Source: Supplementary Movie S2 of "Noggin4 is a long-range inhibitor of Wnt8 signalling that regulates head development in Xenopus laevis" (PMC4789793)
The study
The authors examine what Noggin4 does in frog embryos and how tagged secreted proteins move in the narrow intercellular space between neighbouring cells, using fluorescence recovery after photobleaching (FRAP).

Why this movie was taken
To compare EGFP-Noggin4 alone (upper left) with EGFP-Noggin4 in the presence of TagRFP-Wnt8 (upper right). Tagged proteins come from injected mRNA; the tissue is living animal ectoderm of early-to-mid gastrula embryos, imaged by confocal microscopy. Green is EGFP-Noggin4. Red is TagRFP-Wnt8, shown in the right panel only briefly before bleaching; afterwards that panel shows the green channel. White squares (7.5 × 7.5 µm) mark the bleached regions. Below each image is a plot of normalised intensity in the bleached region against time, with a moving violet line marking the current time. The complete curves are drawn from the first frame, and the two time axes differ (about 150 s left, 500 s right). A clock in seconds is printed on the right panel.

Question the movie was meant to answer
How does EGFP-Noggin4 fluorescence in the bleached region change over time in each of the two conditions?

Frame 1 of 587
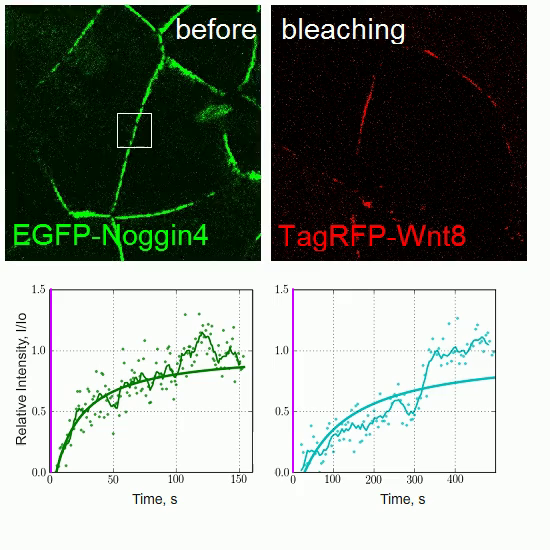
The living animal ectoderm of the gastrula is a sheet of large polygonal cells pressed together, leaving only a narrow fluid- and matrix-filled gap between neighbours. Cells that received the mRNA make EGFP-Noggin4, pass it through the secretory pathway and release it into this gap. There a secreted protein can diffuse, or pause by binding membranes, heparan sulfate proteoglycans or other ligands. Wnt8 is a lipid-modified signal known from other work to bind Frizzled receptors and proteoglycans, so it could plausibly hold a binding partner in place.

FRAP tests this mobility: bleached EGFP stays dark, so signal can return only as unbleached Noggin4 moves in, exchanges with bound molecules or is newly secreted.

The tissue is still unbleached. EGFP-Noggin4 alone outlines the cell borders almost continuously while cell interiors stay dim, as expected if most of the detectable protein is extracellular. It is thicker at some junctions, probably where the gap widens or the border tilts. The target square spans one straight border, so resupply can come along the gap from both sides, and from above and below the focal plane. In the other embryo, TagRFP-Wnt8 marks only some border stretches and scattered spots, suggesting more local retention or uneven expression. Noggin4 there is not yet shown.

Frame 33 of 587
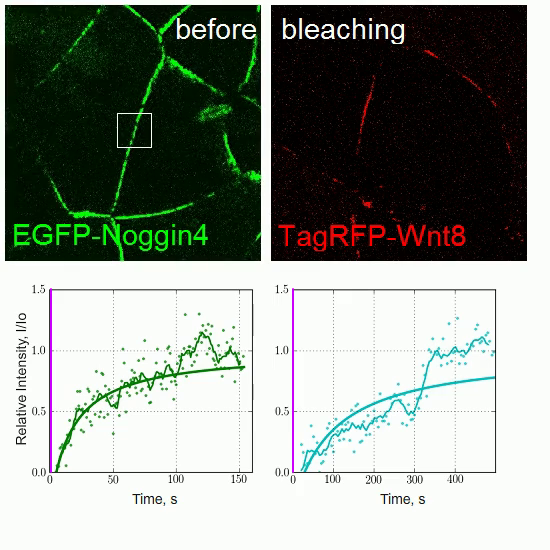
The EGFP-Noggin4 pool between the cells looks close to steady state, but only over a few seconds of real time. The same borders remain outlined, including the stretch inside the target square, and the grainy signal flickers from scan to scan with no net gain or loss. This interval cycles through just five scans, however, so it cannot show slow fading, slow secretion or gradual reshaping of the gap. It does give a usable reference image for the bleach.

A steady outline does not mean that the molecules are still. Noggin4 could be diffusing along the gap and binding and unbinding all the time, with arrivals balancing departures, or it could be firmly held; both would look like this. Bleaching will tell them apart by making one local group of molecules dark.

The TagRFP-Wnt8 pattern is also unchanged, but it is a single held image, so it says nothing about how mobile Wnt8 is.

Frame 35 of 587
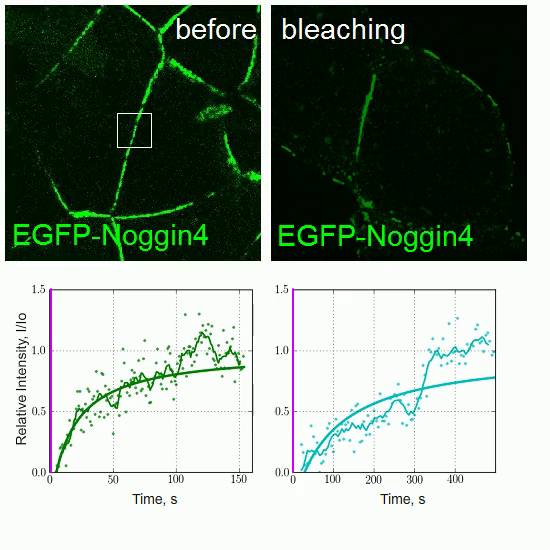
In the Wnt8 embryo, EGFP-Noggin4 occupies largely the same intercellular stretches as TagRFP-Wnt8: the straight border between two cells, the broken arc around the larger cell and the clump near the lower end of that border. The switch from the Wnt8 to the Noggin4 channel reveals this overlap; the proteins have not moved. Noggin4 also appears as fine dots near the borders, where Wnt8 is barely detectable; these could be secretory or endocytic vesicles, or small extracellular clusters.

The overlap fits Noggin4 being held by Wnt8, directly or on shared proteoglycans. It does not prove binding, because two secreted proteins filling the same gap would also coincide. Noggin4 outlines these cells less continuously than in the embryo without Wnt8, which might reflect local retention, but expression or focal plane could differ too.

Both tissues are still unbleached, and Noggin4 alone keeps its steady outline.

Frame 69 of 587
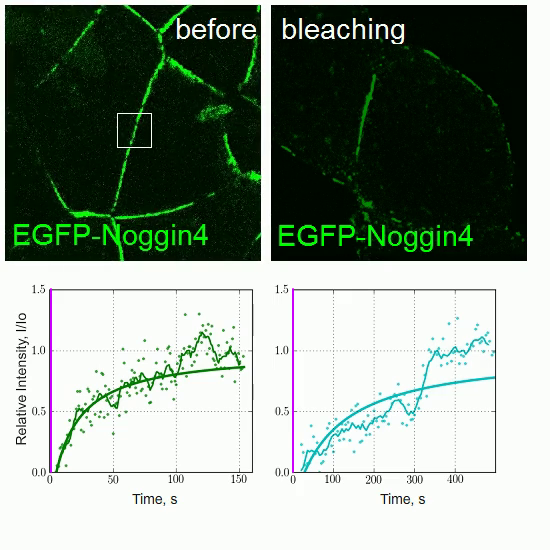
Neither tissue shows anything new, and both are still unbleached. In the embryo without Wnt8, EGFP-Noggin4 keeps outlining the same borders and the beaded stretch inside the target square flickers, but the same five scans are still being cycled. They show that the pool and the cell contacts are stable over several seconds, not that supply to the gap and loss from it stay balanced for longer.

In the Wnt8 embryo, Noggin4 keeps its patchy pattern, with the straight border, the broken arc and the clump all in place. This view is a held image, so its constancy is not evidence that Wnt8 immobilises Noggin4. Its dimmer, less continuous borders also cannot be read as slower movement, because a steady-state pattern reports where the protein is and not how fast it exchanges.

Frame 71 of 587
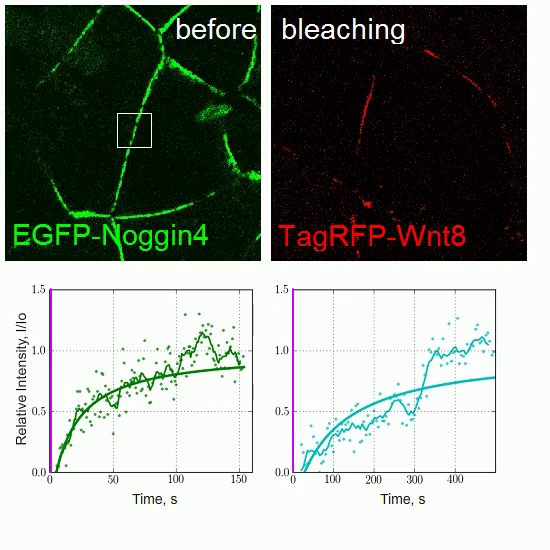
The Wnt8 embryo is simply being viewed through the TagRFP-Wnt8 channel again, so the apparent switch from Noggin4 to Wnt8 is not a loss of one protein or arrival of the other.

The return allows a second comparison of where the two proteins sit. Wnt8 again marks the straight border, parts of the arc and the clump, all places where Noggin4 also collects, but its line is thinner and more broken. The fine Noggin4 dots around the lower end of the straight border have little or no detectable Wnt8. Some Noggin4 may therefore be free of Wnt8, although the Wnt8 signal is weak against its noise and low amounts could be missed. Any retention by Wnt8 would probably affect only part of the Noggin4 pool.

Noggin4 alone is shown by the same repeating scans, with the target stretch unbleached, so mobility remains untested in both embryos.

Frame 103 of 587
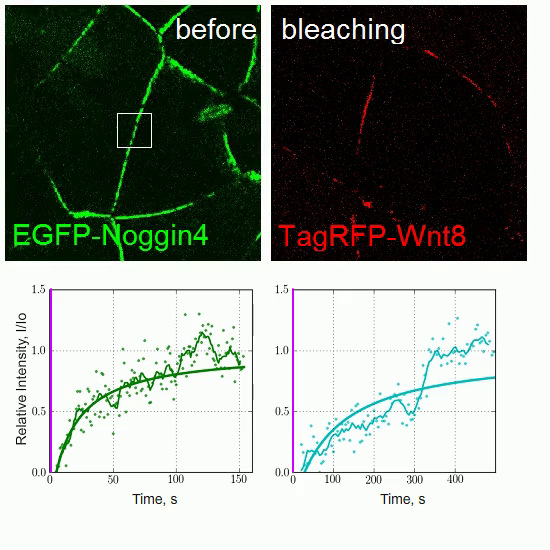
Neither tissue shows a new event, and both are still unbleached. In the embryo with Noggin4 alone, EGFP-Noggin4 keeps outlining the same borders. Along the stretch in the target square, small breaks in the outline differ between successive scans. They are probably sampling noise from few fluorescent molecules in a very narrow gap, rather than lasting clusters or barriers, but only five scans are being repeated here, so a slow change in the breaks could not be seen. This matters for the recovery to come: single readings from so thin a pool will scatter, so only a sustained trend should be read as Noggin4 moving in.

The oval patch set off from the nearby borders is present in every scan. It might be protein in a tilted part of the gap or a pool inside a cell; this single plane cannot tell.

TagRFP-Wnt8 is still a held image, so it adds nothing about Wnt8's mobility or its effect on Noggin4.

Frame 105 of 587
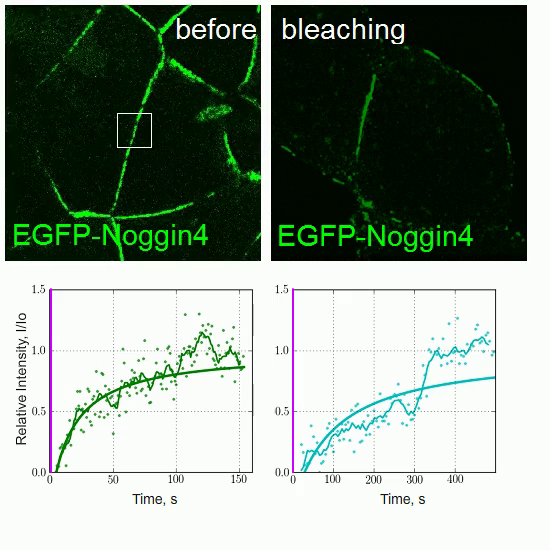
The Wnt8 embryo is again viewed through the EGFP-Noggin4 channel, and both embryos remain unbleached.

This view hints at where the Noggin4 comes from. The two cells on either side of the straight border carry a faint, speckled Noggin4 signal inside, whereas the areas beyond the arc and below the broken diagonal border are nearly black. The speckled cells probably received the mRNA and are secreting or taking up Noggin4, while the dark areas may be cells that inherited little mRNA, or simply lie outside the focal plane. If so, the straight border could be the strongest stretch because both flanking cells feed it, with no need for extra retention by Wnt8. Wnt8 mRNA inherited by the same cells would likewise make the two proteins coincide, which further weakens overlap as evidence of binding.

Noggin4 alone is still shown by the same repeating scans in the other embryo.

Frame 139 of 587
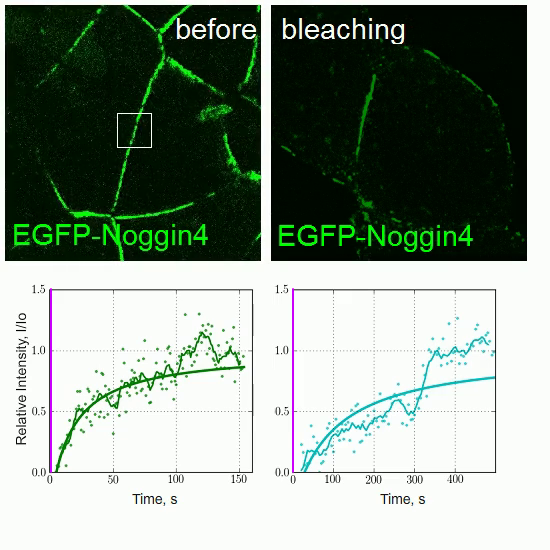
Neither tissue shows a new event, and both are still unbleached. In the embryo with Noggin4 alone, EGFP-Noggin4 keeps the same cell borders outlined, still through the same few repeating scans. The Wnt8 embryo's Noggin4 view is again a held image and tells us nothing new about its dynamics.

This baseline sets up a useful expectation. Freely moving secreted proteins of similar size diffuse at roughly 10–100 µm²/s, including in this tissue (PMC8139832), so Noggin4 should cross a region a few micrometres wide in about a second or less. If it takes much longer to refill the bleached stretch, its movement is probably slowed by repeated binding to membranes or proteoglycans, or by the crowded, narrow gap. Comparing the two embryos would then ask whether Wnt8 adds to that delay, bearing in mind that they also differ in how continuous their Noggin4 supply looks.

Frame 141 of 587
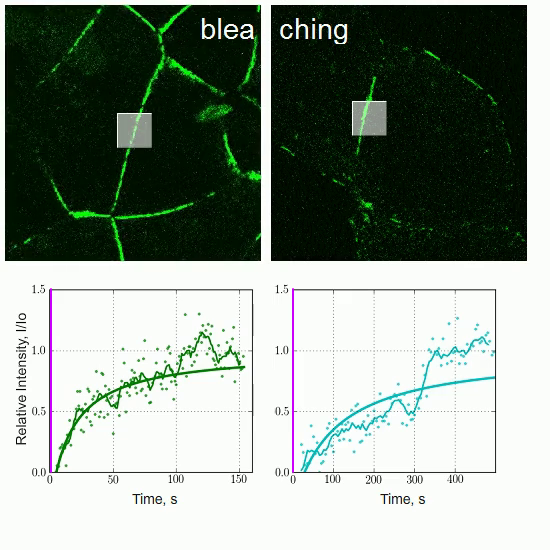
The bleach is now aimed at one intercellular stretch in each embryo, but neither EGFP-Noggin4 pool has visibly lost signal: both borders can still be followed through the shaded squares. Intense light should destroy EGFP's fluorescence while leaving most of the Noggin4 itself in the gap, so the test begins with dark molecules among bright ones, not an emptied space.

The two targets differ in their nearby supply. Noggin4 alone extends well beyond the square in both directions, to junctions with other labelled borders. In the Wnt8 embryo the square covers about two-fifths of the visible straight border, leaving only about 5 µm of labelled gap at either end. Slower recovery there could therefore reflect a smaller reservoir as well as retention by Wnt8. The targets may also differ in length: companion Movie S1, which shows the same Noggin4-alone recording, draws its bleached square as about 12 µm wide.

The Wnt8 embryo's Noggin4 looks grainier and its arc more broken, probably because a noisier scan replaces the smoother held image rather than because protein was lost.

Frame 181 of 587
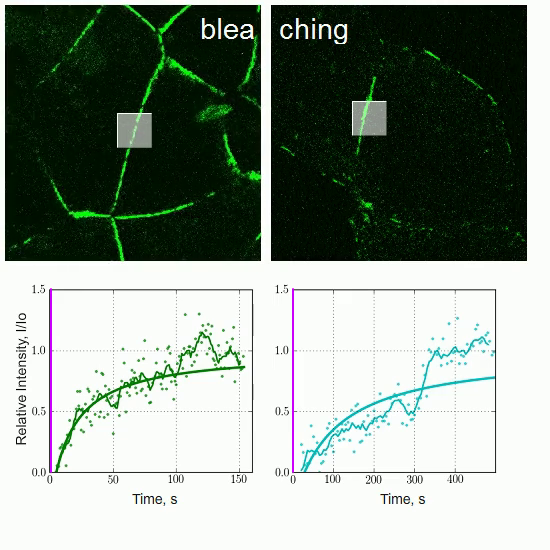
No loss of fluorescence is shown yet. EGFP-Noggin4 can still be followed through both shaded squares, but the Noggin4-alone embryo is still shown by its repeating pre-bleach scans and the Wnt8 embryo by one held scan, with both time markers at zero. This interval therefore only marks the bleaching step and says nothing about how fast Noggin4 moves.

The bleach itself could still shape what follows. If some Noggin4 is mobile, molecules passing through the target while the light is on would be bleached and then carry their darkness into the flanking gap. A longer exposure, or a longer target, would therefore drain more of the nearby bright supply. The plotted readings begin near zero at roughly 5–10 s for Noggin4 alone but only at about 20 s with Wnt8, which could mean a longer bleach or just slower sampling. With its short labelled border, the Wnt8 embryo has less supply to spare, another possible cause of slow refilling besides retention by Wnt8.

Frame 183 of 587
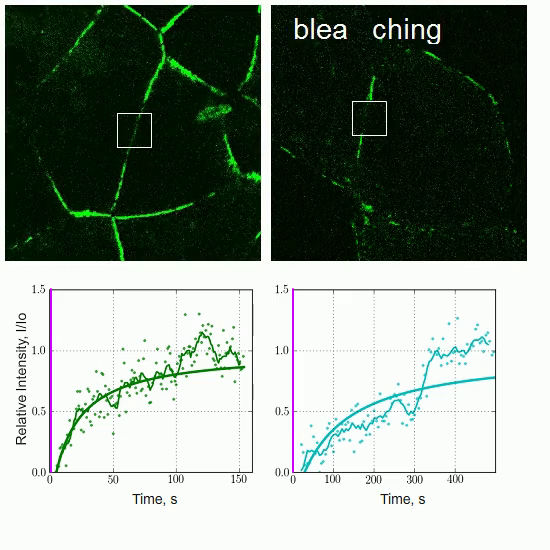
Bleaching has now darkened the EGFP-Noggin4 in both target stretches, while the cells keep their contacts and their other borders stay labelled. The loss is therefore local: the protein is probably still in the gap but no longer fluoresces.

The two bleaches differ in length and depth. With Noggin4 alone, the border is dark well past the drawn square, over about 13 µm, with fairly sharp ends and about 30% of its signal left throughout. That length fits the larger bleach square drawn for this same recording in companion Movie S1, so the dim border beyond the square was most likely bleached directly and is not evidence of dark molecules spreading. With Wnt8, the dark stretch matches the drawn 7.5 µm square, and less than about 10% of the signal remains.

The faint thread without Wnt8 could be inflow during the bleach, but its evenness fits a shallower bleach at least as well. A longer dark stretch should take longer to refill by diffusion, so fast recovery without Wnt8 would be all the more telling.

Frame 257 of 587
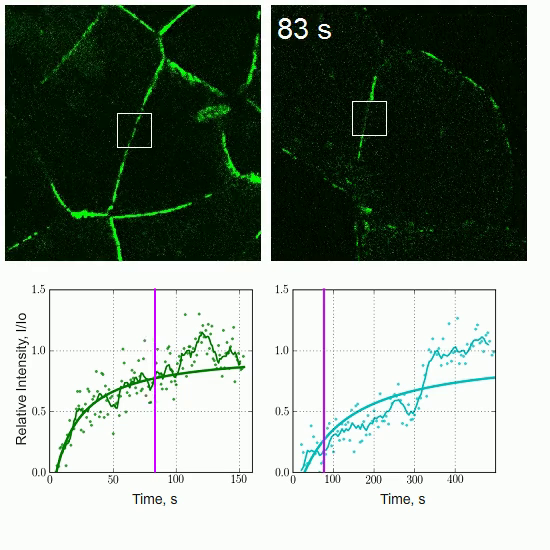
Unbleached EGFP-Noggin4 is refilling the bleached gap much faster in the embryo without Wnt8, although its dark stretch was longer. By 83 s that border again crosses the square as a beaded line. Its plotted reading is about three-quarters of the starting value, having passed half by 25–30 s, but the displayed line has risen only from about 30% to 50% of its pre-bleach brightness. The timing is therefore firmer than the mobile fraction. The refill lasts tens of seconds, not the second or so expected for free diffusion, probably because Noggin4 repeatedly binds and releases membranes or proteoglycans; the narrow gap may add to this.

With Wnt8, only faint specks mark the bleached stretch, plotted at about 0.2 and displayed at roughly a tenth, although labelled border still lies just outside it. Its readings begin some 10–15 s later, too short a delay to explain the gap. The bright Noggin4 beside the square is evidently slow to enter, as expected if Wnt8 holds it, directly or on shared proteoglycans. The smaller labelled reservoir and weaker signal remain alternatives.

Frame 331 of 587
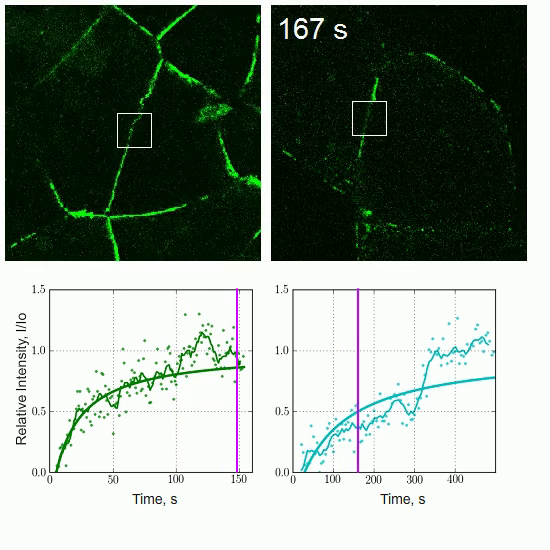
EGFP-Noggin4 alone has finished most of its visible recovery, but how completely it refilled the gap is unclear. Its averaged reading reaches the starting level by about 110 s, then swings between roughly 0.9 and 1.15, while the fitted curve flattens near 0.87. The displayed line, however, levels off at about half its pre-bleach brightness from about 80 s, so a bound or very slow fraction cannot be excluded. The real record stops near 149 s, and later images only reshuffle its last dozen scans. The kinked border and misshapen oval patch come from a single scan with straight borders in the scans before and after it, so the sample moved during that scan; the cells did not reshape their junction.

With Wnt8, Noggin4 is still arriving slowly: the averaged reading roughly doubles, from under 0.2 to about 0.35–0.4, below the fitted 0.5, and only a faint broken thread crosses the square. The labelled border just outside remains far brighter than the bleached stretch. A drained reservoir should have levelled with it, so slow exchange, as expected if Wnt8 retains Noggin4, now seems likelier, though not proven by one embryo.

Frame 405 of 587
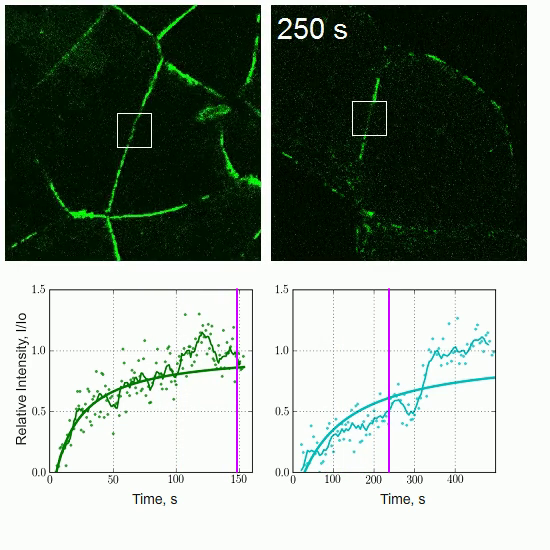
Unbleached EGFP-Noggin4 keeps seeping into the bleached gap of the Wnt8 embryo, and a thin, faint line now joins the labelled border on both sides of the square. The averaged reading has crept from about 0.37 to roughly 0.5, reaching half of the starting level at around 240 s, compared with 25–30 s for Noggin4 alone. The displayed line is still much fainter, no more than about a quarter of its pre-bleach brightness. At least part of this Noggin4 is therefore delayed rather than permanently fixed, as expected if it binds and releases Wnt8 or shared proteoglycans many times on its way in. New secretion from the flanking cells could also contribute. The border above the square is still several times brighter than the refilled stretch, so exchange has not levelled the two. Since the bleach the border and lower clump have drifted by just over 1 µm, so tissue movement or focus drift may affect such weak readings.

Without Wnt8, the final scans are only being replayed, so that embryo adds no further kinetics.

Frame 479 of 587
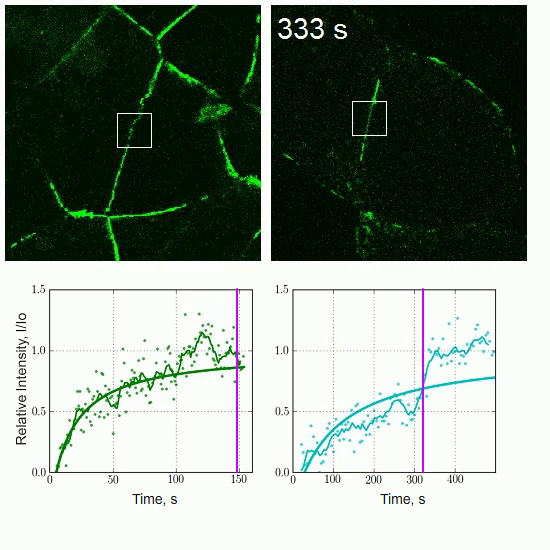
Unbleached EGFP-Noggin4 now spans the bleached gap of the Wnt8 embryo as a clearer, nearly continuous line, but the refilling has not been smooth. The averaged reading rises to about 0.6, slips back to roughly 0.5 near 290–300 s, then climbs steeply to about 0.7, meeting the fitted curve. The image shows the same step: signal in the square rises almost twofold between about 285 and 335 s. Exchange with a bound pool should slow as the gap fills, so this late acceleration probably has another cause. Brighter border has crept about half a micrometre further into the top of the square, where the signal doubles, so drift carrying unbleached Noggin4 into the measured area explains part of it. The centre, beyond that bright edge, also brightens by about half, while the arc and clump do not, so a local tilt or focus change, or local secretion, may add to drift. The slow first 250 s remains the better evidence for retention by Wnt8.

Noggin4 alone adds nothing new, because its last scans are still being replayed in shuffled order, including the kinked one.

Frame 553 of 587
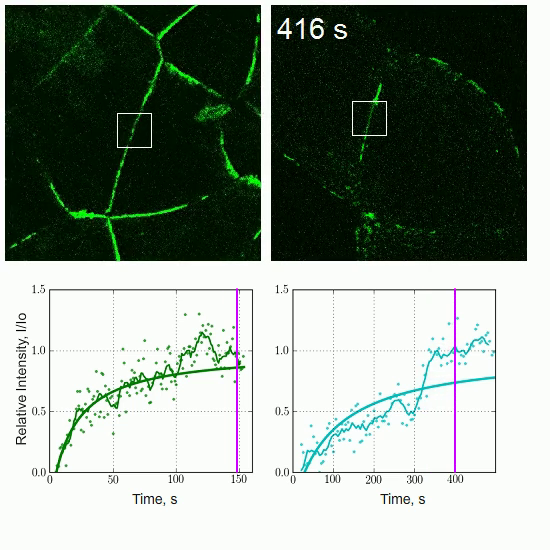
The plotted Noggin4 reading in the Wnt8 embryo climbs to its starting level and then holds there, but this is not simple completion of exchange. The averaged reading goes from about 0.7 to nearly 1.0 within roughly 30 s, then stays flat to about 400 s, well above the fitted 0.73. The image gains little over the same time: most of the step had come by about 335 s, and the signal in the square has since stayed nearly level. A gap refilling from bound and mobile Noggin4 should slow steadily rather than step up.

The upper end of the labelled border has moved almost 1 µm toward the square and the whole stretch has shifted sideways by a similar amount. Its bright part still reaches just over 1 µm into the top of the square, no further than before, while the centre is only about a quarter as bright as the border just above. Drift can thus explain the bright top but not a full recovery. General secretion is unlikely, since the arc does not brighten.

The reading of 1.0 therefore cannot show that all Noggin4 is mobile beside Wnt8. The slow early phase still fits reversible retention, but the final mobile fraction is uncertain.

Noggin4 alone adds no new kinetics.

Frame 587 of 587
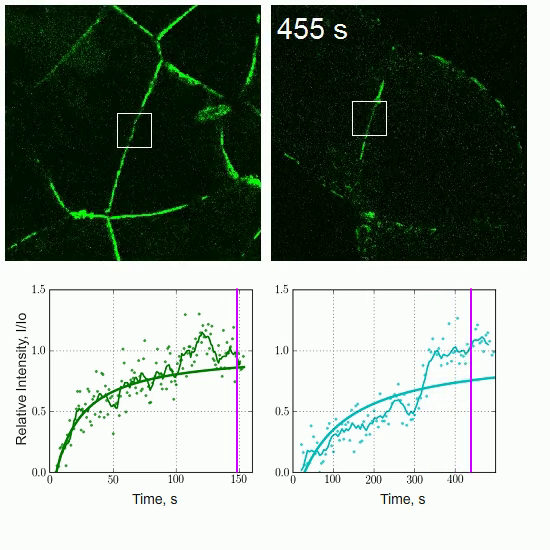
The Noggin4 pool beside Wnt8 has reached a plateau: its averaged reading stays close to 1.0 up to the last marker, and an almost continuous line joins the bright border above the square to the labelled stretch below. The centre is still only about a quarter as bright as the upper border, and the stretch as a whole displays roughly a fifth to two-fifths of its pre-bleach signal, so exchange has not fully mixed the two. The upper end of that border and the arc have shifted back along the border by only about 0.2 µm while still sliding sideways, without a matching fall in the reading. Drift alone is therefore an insecure explanation for the late jump; focus change or local secretion could contribute.

Half recovery took about 25–30 s for Noggin4 alone, whereas beside Wnt8 it took about 165 s by the fit or 240 s by the averaged data, roughly 5–10 times longer, even though the longer stretch was bleached without Wnt8. That fits Wnt8 reversibly retaining Noggin4, directly or through shared proteoglycans, but one embryo per condition, with unequal labelled reservoirs, cannot establish binding. Noggin4 alone still shows only repeated scans.

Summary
Cells of the gastrula ectoderm release EGFP-Noggin4 into the narrow gap between neighbours, where it outlines their borders. Before bleaching, Noggin4 alone gave a nearly continuous outline, shown by only five repeated scans. In the Wnt8 embryo, Noggin4 was patchier and largely overlapped TagRFP-Wnt8, in held images. Bleaching then darkened one stretch of border in each embryo, so returning signal reported unbleached Noggin4 moving in, exchanging with bound molecules or being newly secreted. The dark stretch was about 13 µm long without Wnt8, well past the drawn square, but matched the 7.5 µm square with Wnt8.

By the plot, Noggin4 alone regained half its signal by 25–30 s, about three-quarters by 83 s and roughly its starting level by 110 s. The displayed line rose only from about 30% to 50% of its pre-bleach brightness. This record ends near 149 s, and its last dozen scans are then replayed in shuffled order.

Beside Wnt8, the averaged signal was only about 0.35–0.4 at 167 s and passed half at about 240 s. It dipped near 290–300 s, jumped to about 1.0 by 350 s and stayed near there until the movie ended at 455 s. The displayed line ended at roughly a fifth to two-fifths of its pre-bleach brightness. Reversible retention by Wnt8, directly or through shared proteoglycans, would explain the slow phase.

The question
EGFP-Noggin4 recovers in both conditions, but about 5–10 times more slowly with Wnt8: half recovery takes 25–30 s alone, against about 165 s (fit) or 240 s (averaged data) with Wnt8. The images support this order without the plots: half of the eventual rise comes by about 20 s alone and only by roughly 230–290 s with Wnt8. The longer bleach without Wnt8 should if anything have slowed its diffusive recovery. Frame 183 shows the bleached gaps, frames 257 and 331 show the contrast best, and frames 405–587 show the late recovery with Wnt8.

The movie answers clearly for the early difference, but not for the final extent. Plotted readings end near 1.0 in both, above the fits (about 0.87 alone at 150 s; about 0.75 with Wnt8 at the end), yet both displayed lines stay visibly dimmer than before bleaching. How the plots were normalised is not shown, and display contrast may understate faint signal. One embryo per condition, with unequal bleaches and labelled supply, cannot establish that Wnt8 causes the delay.

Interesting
1. Noggin4 alone refills far more slowly than the second or so expected for free diffusion in water, so it probably binds matrix or membranes even without added Wnt8. Confidence is moderate, because gap geometry also matters: in this tissue even a secreted fluorescent protein with no specific surface binding has a slow component (PMC8139832). Compare secreted EGFP in the same gap, and Noggin4 after heparan sulfate is removed.

2. The plots and the images disagree about how much Noggin4 returns. The displayed line without Wnt8 levels off at about half from about 80 s, which could mean a bound or very slow fraction that the plot does not show. Confidence is low, because the display may not be linear. Measure raw intensities against unbleached borders, with the same bleached length in both conditions.

3. Beside Wnt8, Noggin4 signal jumped at about 300–350 s, which simple exchange does not predict. Drift brought bright border into the top of the square, but the centre also brightened by about half while the arc and clump did not. A similar late dip and step appears for Noggin2 without Wnt8 in companion Movie S1, so it is probably not specific to Wnt8. Focus change or local tilt is likeliest, and local secretion remains possible. Confidence is low. Track the border in z-stacks with a membrane marker, and repeat with secretion blocked.

